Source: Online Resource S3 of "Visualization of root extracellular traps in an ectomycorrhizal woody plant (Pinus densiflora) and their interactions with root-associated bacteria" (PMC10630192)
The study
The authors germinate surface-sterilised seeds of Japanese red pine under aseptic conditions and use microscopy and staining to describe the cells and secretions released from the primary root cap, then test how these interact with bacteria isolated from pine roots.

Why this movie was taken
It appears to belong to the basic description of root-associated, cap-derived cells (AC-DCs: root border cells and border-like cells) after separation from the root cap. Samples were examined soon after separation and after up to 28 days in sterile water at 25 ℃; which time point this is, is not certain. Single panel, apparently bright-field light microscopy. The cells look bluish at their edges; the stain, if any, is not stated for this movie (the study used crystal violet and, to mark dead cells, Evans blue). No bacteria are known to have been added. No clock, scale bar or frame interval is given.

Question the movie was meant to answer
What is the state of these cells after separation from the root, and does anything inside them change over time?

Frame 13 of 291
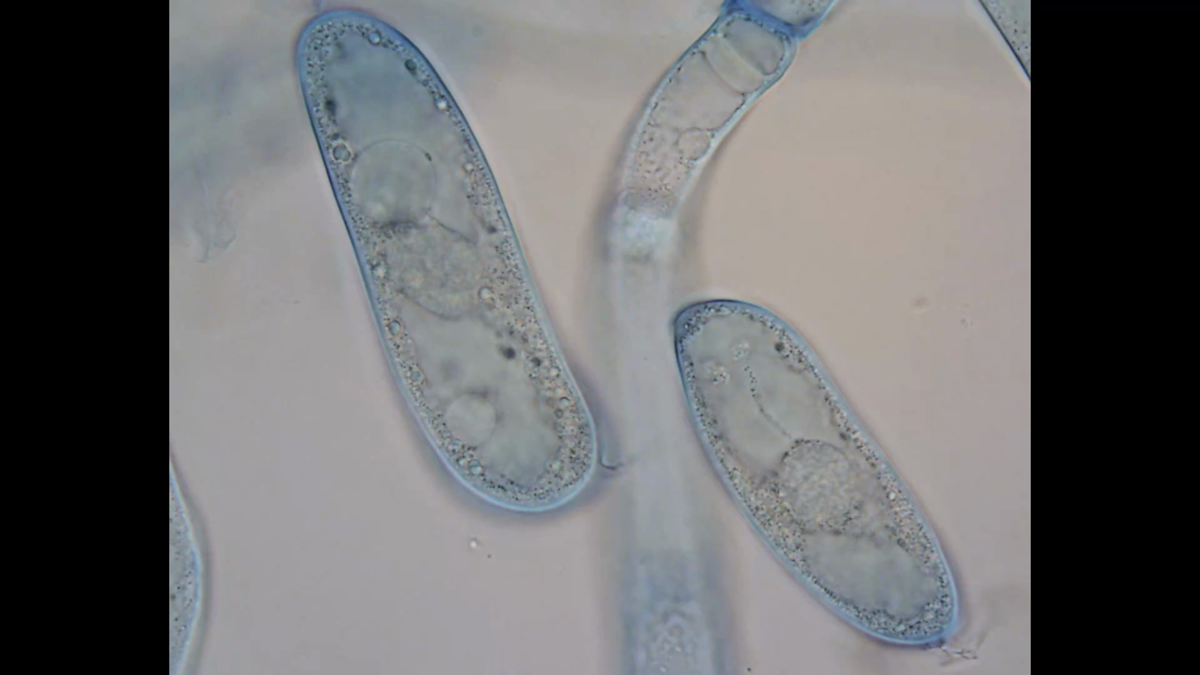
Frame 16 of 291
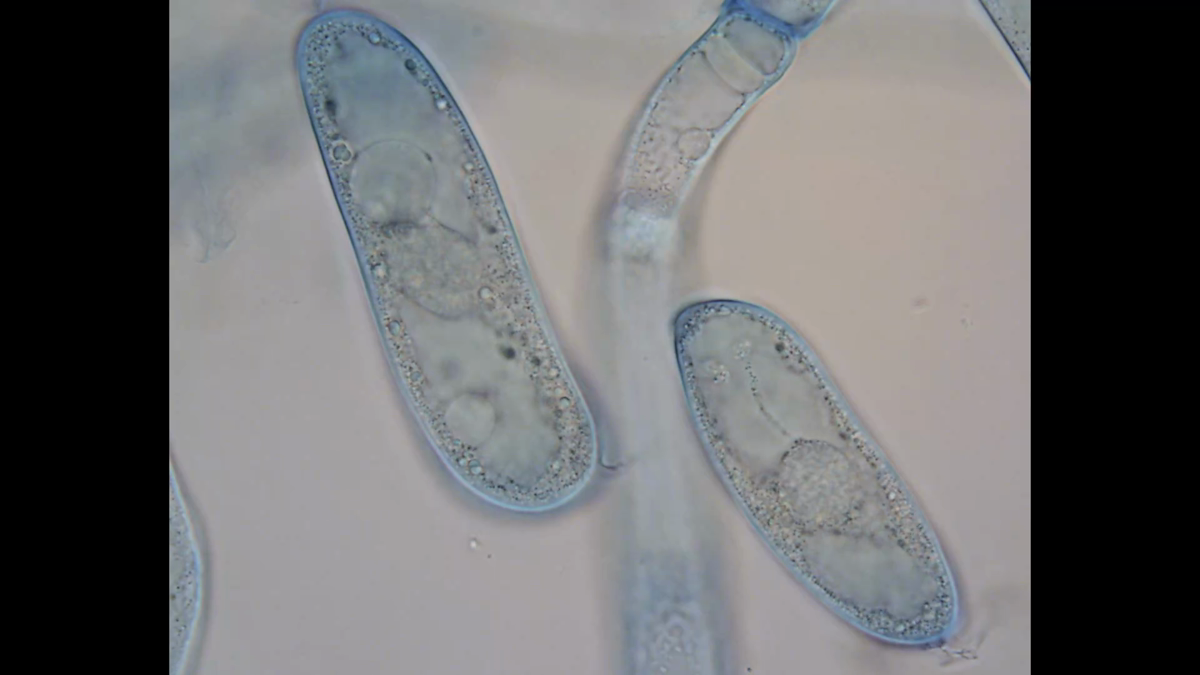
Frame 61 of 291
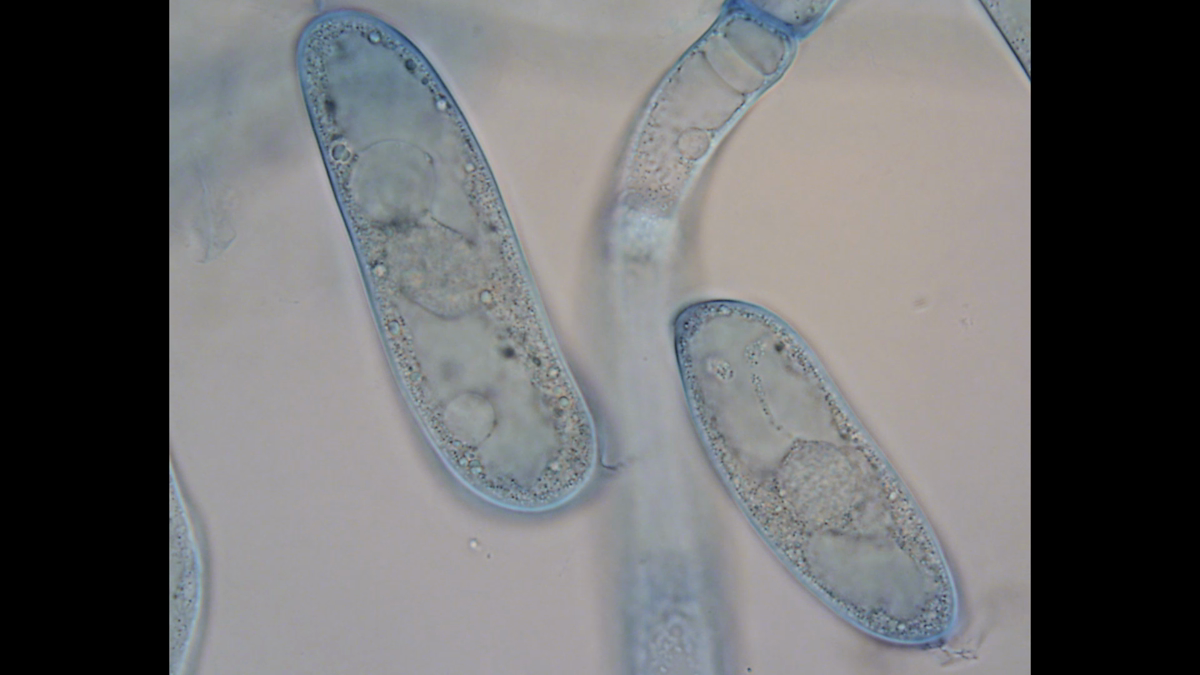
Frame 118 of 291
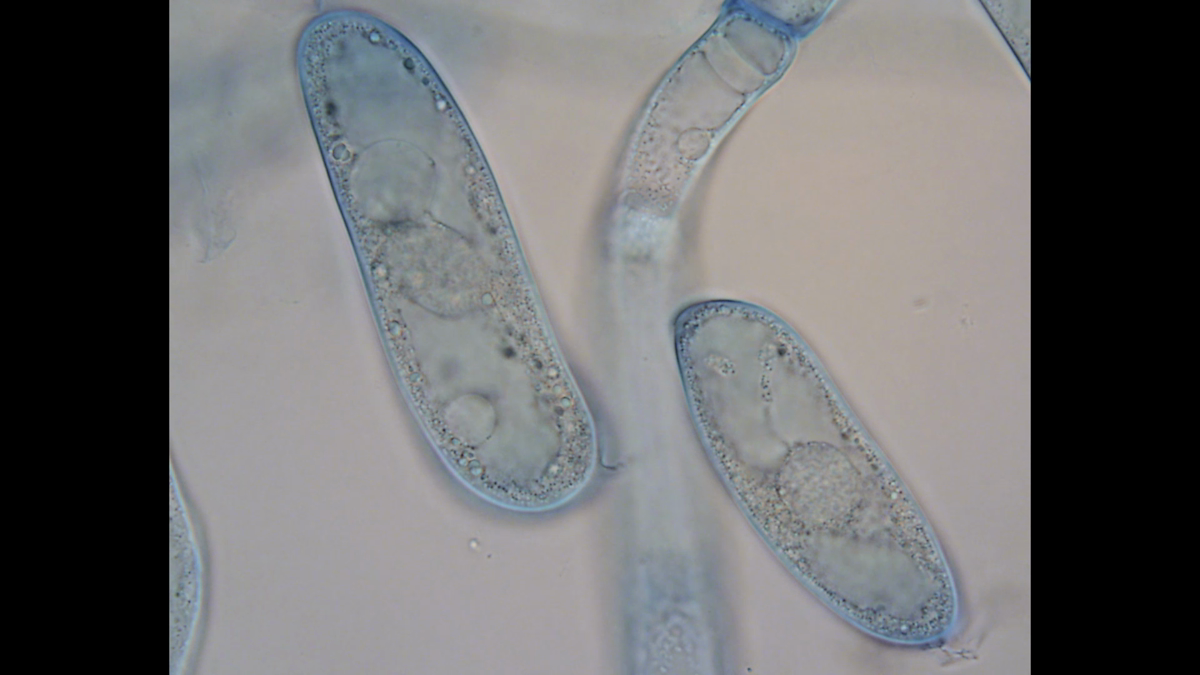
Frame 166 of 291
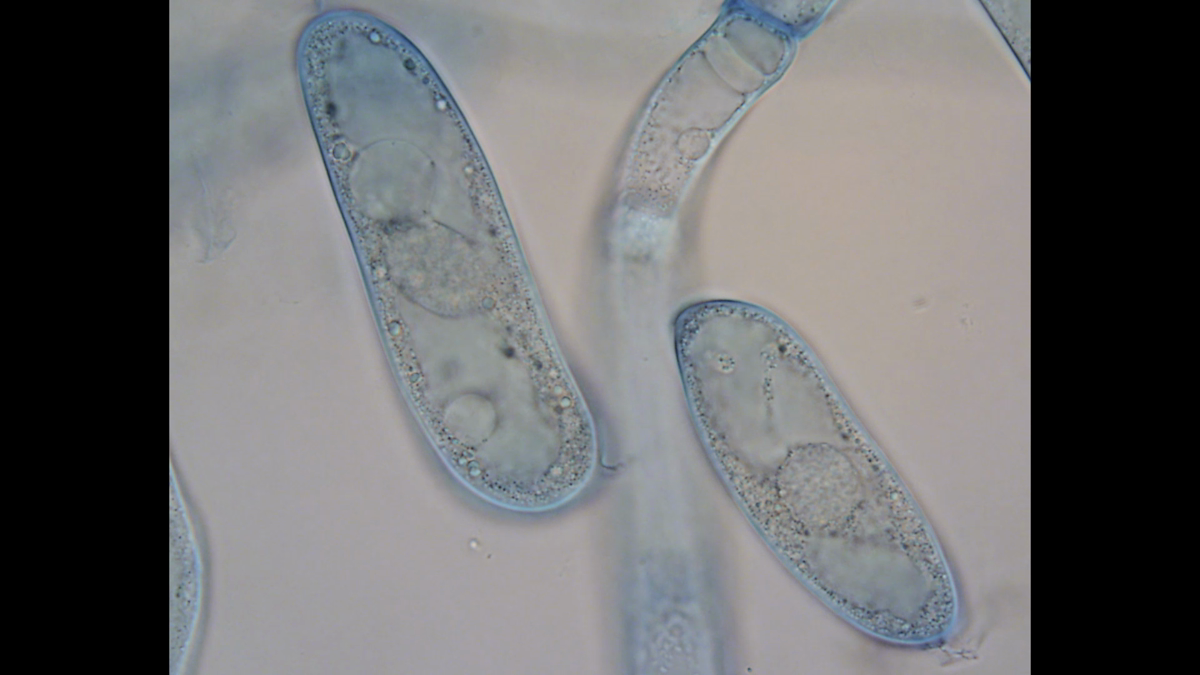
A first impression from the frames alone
Successive granules use the same narrow one-way lanes while their neighbours only jitter. Seen: in the longer cell, granules move up the inner cytoplasmic edge toward the presumed nucleus in several separate episodes. In the shorter cell, dark granules follow one another down the nuclear flank, most clearly at about frames 190 to 270. Most nearby granules wander without direction. Known: straight, repeated runs on a fixed path are typical of myosin-driven transport on actin. Inference: this is the movie's best sign that the separated cells are alive. The lanes lie against the vacuole or nucleus rather than against the wall, which suggests perinuclear or subtonoplast tracks. Flow driven by lamp heating is not excluded.

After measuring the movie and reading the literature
Granules stream along inner lanes, jitter near wall
In both freshly shed pine root-cap cells in this movie, small granules follow one another mostly one way along a few narrow lanes beside the vacuole or nucleus, while granules about 10 pixels nearer the wall mostly jitter; this fits ordinary cytoplasmic streaming, which the source paper already names.

Tests that would settle the cause, namely actin or myosin inhibitors, killed cells in the same optics and varied lamp power, do not exist in these data. What follows concerns movement; its motor is inferred.

Two cells newly shed from a pine root cap lie still. Their granules do not all behave alike. The first reader saw granules following one another along narrow lanes while neighbours jitter. That holds in 2 of 2 cells and 3 of 3 lanes measured.

Drift is 0.1 px or less, though duplicate frames recur and were removed. Kymographs along the inner face of the cytoplasm on both sides of the long cell, and along the right flank of the short cell's nucleus, show many successive streaks of one slope. Lines 8-12 px closer to the wall show almost none. Moves over 8 px were 18 forward to 1 back, 9 to 0 and 24 to 1, the same sign in every third of the movie. MSD exponents were 1.12-1.31 in lanes and 0.56-0.80 nearer the wall. Lanes were drawn after seeing tracks, so the ratios are flattering; the kymographs do not depend on linking.

The long cell has opposed flanks, up on the left and mainly down on the right. In the short cell only the right flank is clear. The strand and the cell ends show no direction, two near-wall lines creep slightly with their lanes, and drift does not rise with depth everywhere. Deep cytoplasm as a whole is not superdiffusive (exponent 0.92); only the lanes are.

Elsewhere, runs keep their direction in 2 of 2 day-7 cells, more weakly. In one crystal-violet cell they share no direction. That cell nevertheless gives more short apparent runs than these cells do, so consistency of direction, not number of runs, is the useful sign.

Lamp heating is unlikely, since it would have to push granules opposite ways in one cell and spare those 10 px away, but it was not tested. Streaming is the simplest reading: Chara shows slow outer and opposed inner layers, and leaf cells show rare myosin-driven runs among common wiggling. Phalloidin shows filaments in elongated cap cells but looks diffuse in an oval one. Whether each granule is driven or dragged, and on which membrane, cannot be told.

The source paper already names this: the caption reads cytoplasmic streaming immediately after detachment, and the text agrees, with FDA viability images. Lane geometry was not found in the passages read. A true observation, a fair sign of life, and an ordinary one.

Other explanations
1. Lamp-heated or bulk fluid flow: about 4%. For: lamp power never varied. Against: drift 0.1 px or less; opposed lanes in the long cell; slow granules about 10 px from the lanes. The stained cell lacks coherent flow, but optics and stain differ, so this is weak evidence.

2. Passive drag in cytoplasm moved by other organelles, instead of a motor on each granule: about 30% as the proximate mode, a sub-case of streaming. Cannot be separated here.

3. Tracker bias or chance choice of lanes: about 3%. For: lanes chosen after seeing tracks; the stained cell yields many apparent runs. Against: kymographs need no linking; sign constant in all thirds; 18:1, 9:0, 24:1.

4. Brownian motion: about 1% for the lane granules (exponents 1.12-1.31); a fair description of many others.

5. Slow reshaping of vacuole or strands carrying granules: about 3% for the lanes; it does account for the sideways-moving strand in the short cell.

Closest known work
Nearest opened: PMC12086157 (Chara internodal cells; opened in passages): stationary cortex, moving endoplasm on subcortical actin bundles, opposite streams. Same: slow outer layer, inner streams, opposed flanks. Differs: giant alga with fixed chloroplast layer and actin shown.

PMC10630192 (source; opened in passages): same movie, called cytoplasmic streaming; geometry not measured.

PMC13680970 (Nicotiana leaf epidermis; opened in passages): myosin XI-driven linear runs versus wiggling, only 2-7% of time in linear motion. Same: a few directed among many jittering organelles. Differs: species, markers, molecular tests; it also discusses passive drag.

PMC3953408 (Arabidopsis root hair; opened in passages): circulation and bidirectional movement on actin bundles. Differs: attached growing cell.

PMC12640333 (border cell review; opened in passages): survival of border cells in water; no streaming geometry in the passages found.

PMC7935954 and PMC4690613: not opened, search abstracts only.

Left as new: only the measured lane layout in two detached pine cap cells.

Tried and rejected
Straight tracks on the cell walls: the spot tracker sliding along an edge. They remain in the box counts of a check and the coherence of a check, and mostly spoil the short left-flank count.

First hand-drawn kymographs missed lane A because the line was off the lane; redrawn from tracks.

Run frequency as a sign of life: rejected, the crystal-violet cell has more runs over 8 px (10.7%) than the cells here.

'All granules move toward the nucleus': rejected.

Complete rotation round each cell: not established; cell ends and the strand show no direction and the short left flank is weak.

Larger granules moving slower: seen only by eye, not measured, so dropped.

A windowed image-correlation velocity routine was written but not run.

Absolute speed: not attempted, no scale or clock. All 40 calls were used, so no further test could be added on checking.

